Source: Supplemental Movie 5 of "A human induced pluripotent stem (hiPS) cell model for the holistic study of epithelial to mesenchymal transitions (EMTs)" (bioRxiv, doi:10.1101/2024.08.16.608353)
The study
The authors induce an epithelial to mesenchymal transition (EMT) in human iPS cells (WTC-11 line) grown either as flat 2D colonies or as hollow 3D lumenoids, and film it live to compare cell behaviour, marker proteins, cell junctions and basement membrane between these starting geometries.

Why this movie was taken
It is the 2D colony example in a set of faster recordings of cell junctions, one per culture condition. The colony was plated on Matrigel-coated glass; EMT was induced with CHIR99021 (a GSK3β inhibitor that activates the Wnt pathway) in medium with dilute Matrigel. Cells express mEGFP-tagged ZO-1, a tight-junction protein that outlines the cells' apical faces. Single panel: maximum projection of two Z-slices, spinning-disk confocal, denoised, in pseudo-colour by ZO-1 intensity (dark blue low, through purple and orange, to yellow-white high). One frame every 3 min; the printed clock is hours:minutes after induction, 20:18 to 20:54. Scale bar 10 µm.

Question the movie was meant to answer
What happens to the ZO-1 outlines and the apical faces of individual cells, and of their neighbours, during this period after EMT induction?

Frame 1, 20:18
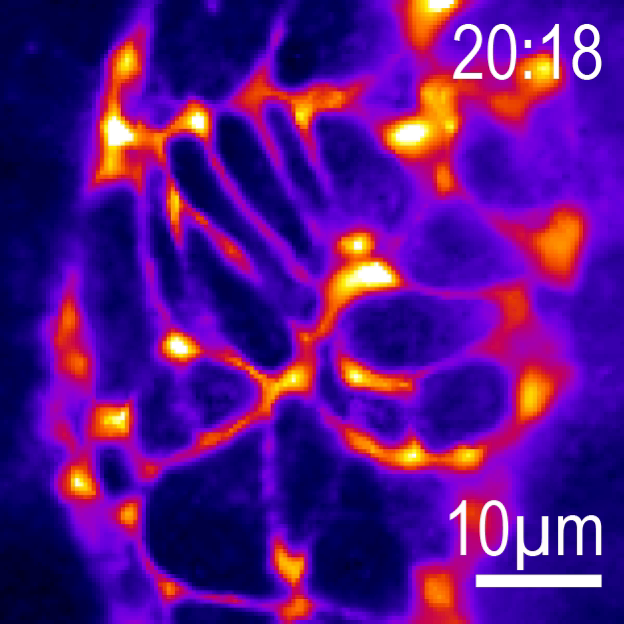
These hiPS cells form an epithelial sheet in which each cell is joined to its neighbours by a belt of junctions around its apical face. ZO-1 is the cytoplasmic scaffold of the tight junction, linking claudins and occludin to cortical actomyosin, so mEGFP-ZO-1 traces the outline of each apical face and shows where junctions carry more or less scaffold. CHIR99021 inhibits GSK3β, which stabilises β-catenin and, in hiPS cells, drives a mesoderm-like EMT. To leave the sheet, a cell must give up its apical face while its neighbours close the gap; the movie asks how that happens.

About 20 hours after induction, the cells still hold a connected ZO-1 network, so they have not yet dismantled their junctions here, but it is far from a regular honeycomb. Some apical faces span roughly 10 µm, a fan of neighbours is squeezed into slivers about 2–3 µm wide, and one face near the colony's flank is only about 2 µm across, ringed by dense ZO-1 spots. ZO-1 is concentrated at vertices and a few thick edges, while other edges are faint. The dense spots may be apical faces already constricted, or junctions gathered or tilted in the projection; a single frame cannot distinguish these.

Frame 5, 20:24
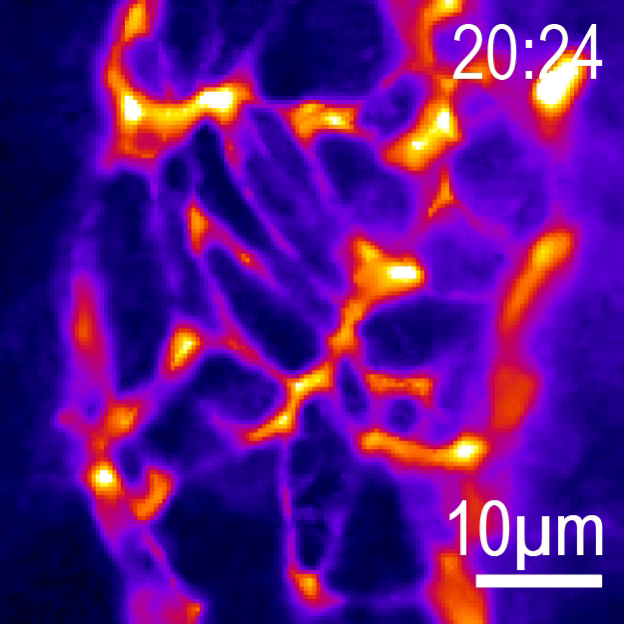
The cells are now redistributing ZO-1 unevenly: one contact loses most of its belt while nearby apical faces constrict. The edge separating the large apical face from the smaller faces on its central side was continuous at 20:18, thinned along its flank-side half by 20:21, and is only a faint line there by 20:24. Dense ZO-1 remains at both ends, as a short stub toward the colony centre and a hook beside the tiny flank face. The contact has lost scaffold but still leaves a trace, so this looks like weakening, with ZO-1 retained or gathered at the ends, perhaps under actomyosin tension. The edge could instead be sinking below the two imaged slices, and ZO-1 alone cannot show whether the membranes separated.

On the opposite side of the central junction cluster, two neighbouring faces between a pair of thick edges shrink together. The smaller goes from about 5 µm to 2.5 µm across after 20:21. The larger, about 45 µm² at 20:18, falls to about 27 µm² by 20:21 and has lost its sharp outline by 20:24. This suggests apical constriction of adjacent cells rather than of one isolated cell. The slivers persist but stay compressed, and the ZO-1 masses capping them join into a bar. No cell has visibly left.

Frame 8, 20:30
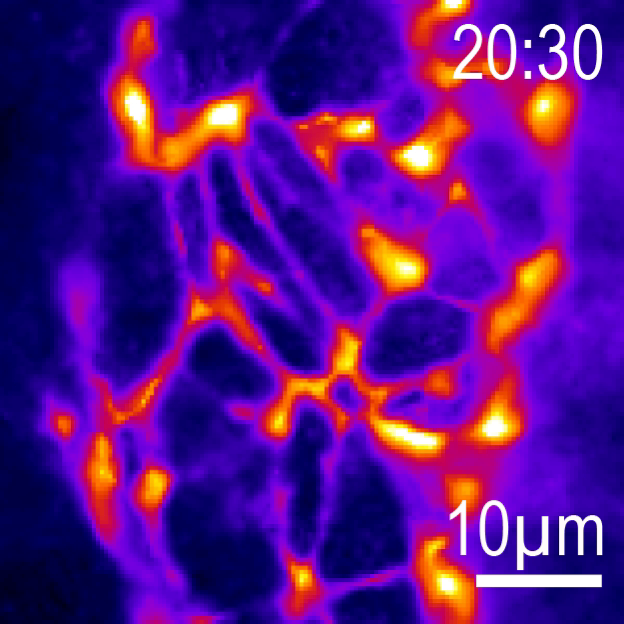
Apical faces around the central junction cluster are now collapsing. One, elongated and about 6 µm long at 20:24, is a ring roughly 2 µm across by 20:30, enclosed by dense ZO-1, with neighbours' edges converging on it like a small rosette. Beside it, the face between the two thick edges flattens to a slit about 1.5 µm wide. A wide sliver in the fan also shortens from about 12.5 to 10 µm and loses roughly a third of its apical area. Several faces shrinking at once, each within a closed ZO-1 outline, favours true constriction over edges seen obliquely. In the mouse primitive streak, ingressing cells shrink their apical faces out of step with their neighbours, in actomyosin-linked pulses (PMC10171865); myosin is not imaged here, and no cell has visibly left.

The weakened contact stays faint but traceable toward the flank. Its central stub shortens from about 4 µm to a compact knot and the hook at the other end rounds up, as expected if tension is released, though drift out of the two slices remains possible. Another edge of the large face also becomes blurred and patchy.

Loss is not uniform: toward the flank, two dense ZO-1 clumps spread into a thinner, more continuous edge, so gathered scaffold can redistribute within minutes.

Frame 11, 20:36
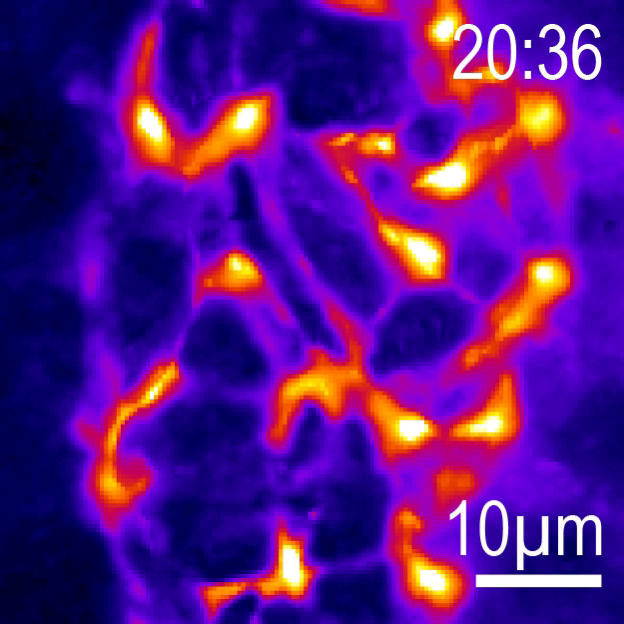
Small apical faces are now closing. The central ring flattens to a slit by 20:33, then disappears into a solid ZO-1 arch by 20:36. Over the same minutes the neighbouring slit between the two thick edges loses its opening, leaving diffuse signal between dense clumps. At the flank, the tiny face shrinks to about 1.5 µm and its borders draw into one curved cord, although a single frame cannot show that it stays closed. Constriction therefore takes a visible face to nothing within minutes, with neighbours' junctions brought together rather than leaving a visible hole. These cells have lost their visible apical faces, probably a step toward leaving the sheet, but ZO-1 does not show where their bodies go.

The shrinking sliver is close behind: its area falls from about 29 to 22 µm² by 20:33, and by 20:36 it is pinched nearly shut as the ZO-1 at its cap condenses into a compact wedge.

The two long edges of a narrow face, on the far side of the arch from the slivers, fade until its outline is barely traceable, while dense ZO-1 remains at their ends. Thin edges soften across much of the field at 20:36, so a small shift in depth could explain this. The earlier weakened contact is drawn more clearly at 20:33, as faint lines across the large face, so it may be rebuilding or returning to the imaged slices.

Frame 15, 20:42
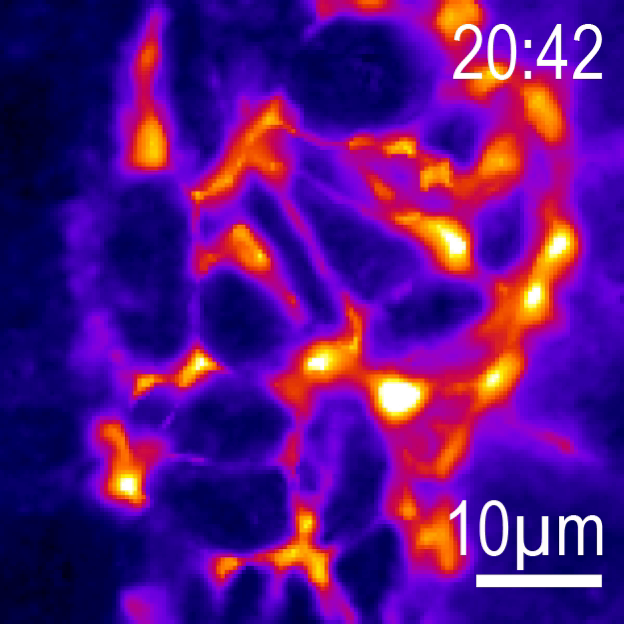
One cell completes apical closure while other contacts recover their belts. The sliver that was pinching shut at 20:36 has no visible face by 20:39: its long borders have come together into one thick ZO-1 bar about 8 µm long running from the wedge to the central junction cluster. Starting from about 45 µm² at 20:24, it closed in roughly 15 minutes, shortening from its capped end.

Elsewhere the cells are remodelling junctions rather than simply dismantling them. By 20:39 thin edges cross the area that looked like one large apical face, and by 20:42 they outline two faces, each about 10 by 6 µm. From the central arch, a dense arm extends into an edge reaching the next vertex away from the slivers, as if stored scaffold were feeding back along the contact. Because several edges sharpen together, junctions rising into the two imaged slices could contribute.

At the flank, a small face appears beside the cord at 20:39 and widens to about 3 µm, either reopening or newly exposed; the cord then breaks into two clumps. The central ring stays closed, its ZO-1 condensing into a compact mass, and a second very dense mass marks the place where the slit between the thick edges was lost.

The V-shaped junction near the flank splits at its base, while dense clumps on the opposite side join into a chain. Tension probably drives this, but it is not measured here.

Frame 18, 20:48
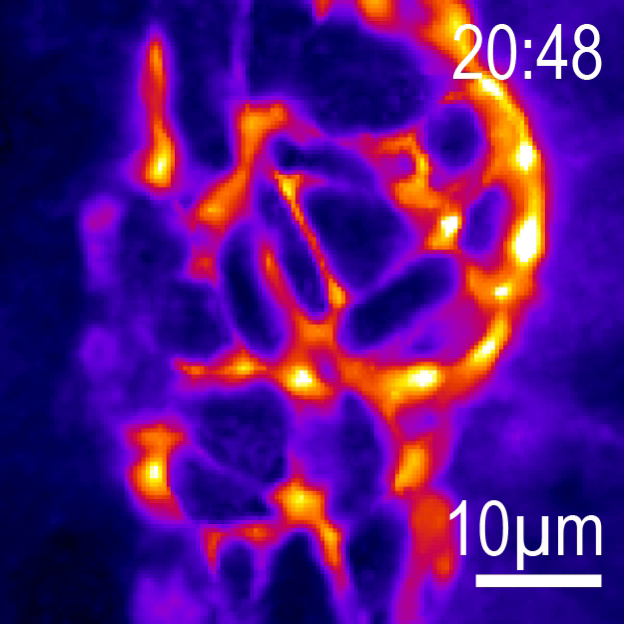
The whole cluster of cells now draws together and gathers ZO-1 into a shared boundary. Separate clumps on the side opposite the flank join by 20:48 into one smooth arc more than 20 µm long, which shifts 1-2 µm inward. The dense flank junction and the vertex beyond the central mass each come 4-5 µm closer to that mass in the same 6 minutes. Movement toward the centre from different sides cannot be drift of the field; it means the apical network is contracting or folding. The shape of the arc resembles the supracellular actomyosin cables known from developing epithelia (PMC12448320), but without myosin this is a guess.

Inside, faces are squeezed. The opening on the flank side of the ZO-1 wedge, about 1.5 µm wide at 20:42, is gone by 20:45, and an oval face beside the arc becomes an elongated one about 4 µm wide. One long edge of a sliver becomes straight and ZO-1-rich, so scaffold builds on some contacts during compression.

Closure is not plainly permanent. As the compact central mass spreads into a bar linked to the arc, a slit about 1-2 µm wide appears within it at 20:48, near where the ring closed; it may be the same face reopening or a new one.

The contact between the two recovered faces breaks into faint patches at 20:45, then returns as a thin oblique line, which favours a persistent, weakly labelled junction that fluctuates or shifts in depth. The small flank face is no longer distinguishable.

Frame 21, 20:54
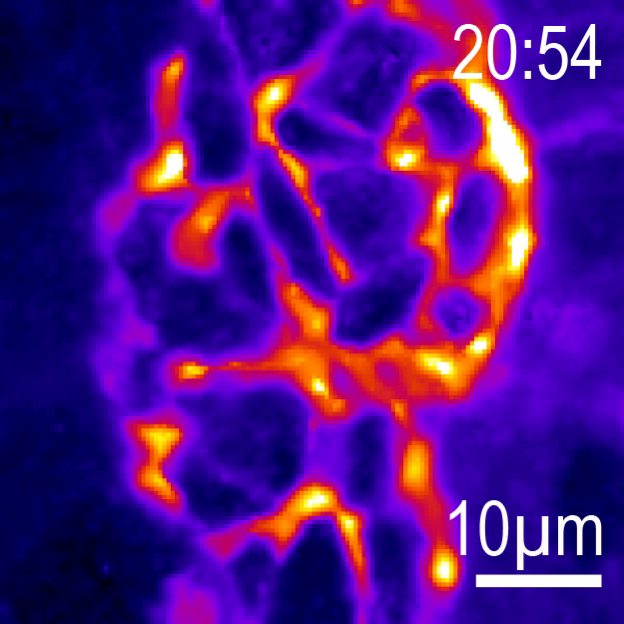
The cells are again losing ZO-1 from one contact while reinforcing others. The border between the curved sliver and its flank-side neighbour breaks by 20:51. By 20:54 their outlines merge into one dark area about 12 µm across, with the remaining scaffold forming a blunt stub about 4 µm long. This repeats the earlier sequence of a fading edge with dense ends, but given that contact's partial return, it does not prove that the membranes separated or fused. The edge may have weakened or dipped below the imaged slices.

Along the shared arc, ZO-1 intensifies in the upper stretch while the stretch next to it is dimmer than at 20:48, so scaffold is probably shifting along the arc. A bordering face lengthens from about 6 to 8 µm, and a small face about 3–4 µm across becomes outlined where the signal was diffuse. The slit in the central mass persists and a second one appears near it by 20:54. Inward pull alone therefore does not account for all neighbours: some faces shrink as others expand or emerge.

Over these 36 minutes, then, several apical faces close, others reshape or reappear, and the connected but unstable junction network draws together. No cell is seen leaving, so completed EMT is not shown.

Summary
ZO-1 scaffolds the tight-junction belt around each apical face, so its outlines report both apical shape and where scaffold accumulates. About 20 hours after CHIR99021, these hiPS cells still share a connected but irregular belt network, with compressed sliver faces and dense ZO-1 at vertices. From 20:21 one contact weakens to a faint line while its ends stay ZO-1-rich. Several small faces then close at different times: a central face shrinks to a ring about 2 µm across at 20:30 and is lost in a ZO-1 arch by 20:36, a face between two thick edges goes by 20:36, and a sliver of about 45 µm² at 20:24 is replaced by a ZO-1 bar by 20:39. The weakened contact is clear again by 20:42. Between 20:42 and 20:48 the cluster draws inward and separate clumps join into an arc over 20 µm long. By 20:54 part of the arc is brighter, small openings have appeared in the central mass, and another contact has faded. Actomyosin tension probably drives much of this, but it was not imaged. The cells remodel their junctions without visibly completing EMT.

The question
Partly answered. Individual apical faces constrict and close without leaving a visible hole, most clearly the central ring and the sliver, whose borders zip into one thick junction. The sliver lost about 1.7 µm² per minute from 20:18 to 20:33, similar to ingressing cells in the mouse primitive streak, which average 1.1 and peak near 4.6 µm² per minute (PMC10171865). Closure is asynchronous, as it is there. Neighbours do not respond uniformly: some narrow while others lengthen or appear (20:48 to 20:54). Outlines become uneven, yet the network persists, and lost edges can return, so fading is not proof of dismantling. Two slices cannot separate junction loss from movement in depth, and without membrane or cell-body labels the movie does not show whether the constricted cells leave the sheet.

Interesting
ZO-1 gathers into clumps and spreads again within minutes: the central mass compact at 20:42 is a bar by 20:48. During belt assembly in other epithelial cells, condensed ZO-1 spreads along the apical interface (PMC11324514), so these may be mobile scaffold stores, or simply crowded junctions. I am confident of the rearrangement, not its cause. FRAP and full Z-stacks with a membrane marker would help.

Dense ZO-1 on opposite sides of the cluster comes closer, from roughly 43 µm apart at 20:18 to 33 µm at 20:54, and a vertex on a third side also moves toward the centre. Field drift cannot do this. A contractile supracellular cable, the summed constriction of individual faces, or folding of the sheet could. Myosin imaging and laser cutting of the arc would test this; ROCK inhibition would be harder to read, because contractility itself affects mesoderm induction and EMT in human pluripotent cells (PMC13108843).

Contacts repeatedly fade along their length while their ends stay dense, and one recovers; a slit also appears at 20:48 near where the central face closed. Junction weakening, and perhaps closure, may be reversible before any commitment to EMT. My confidence is low to moderate. E-cadherin and membrane co-imaging in depth, with tracking until cells leave, compared with uninduced colonies, would test it.

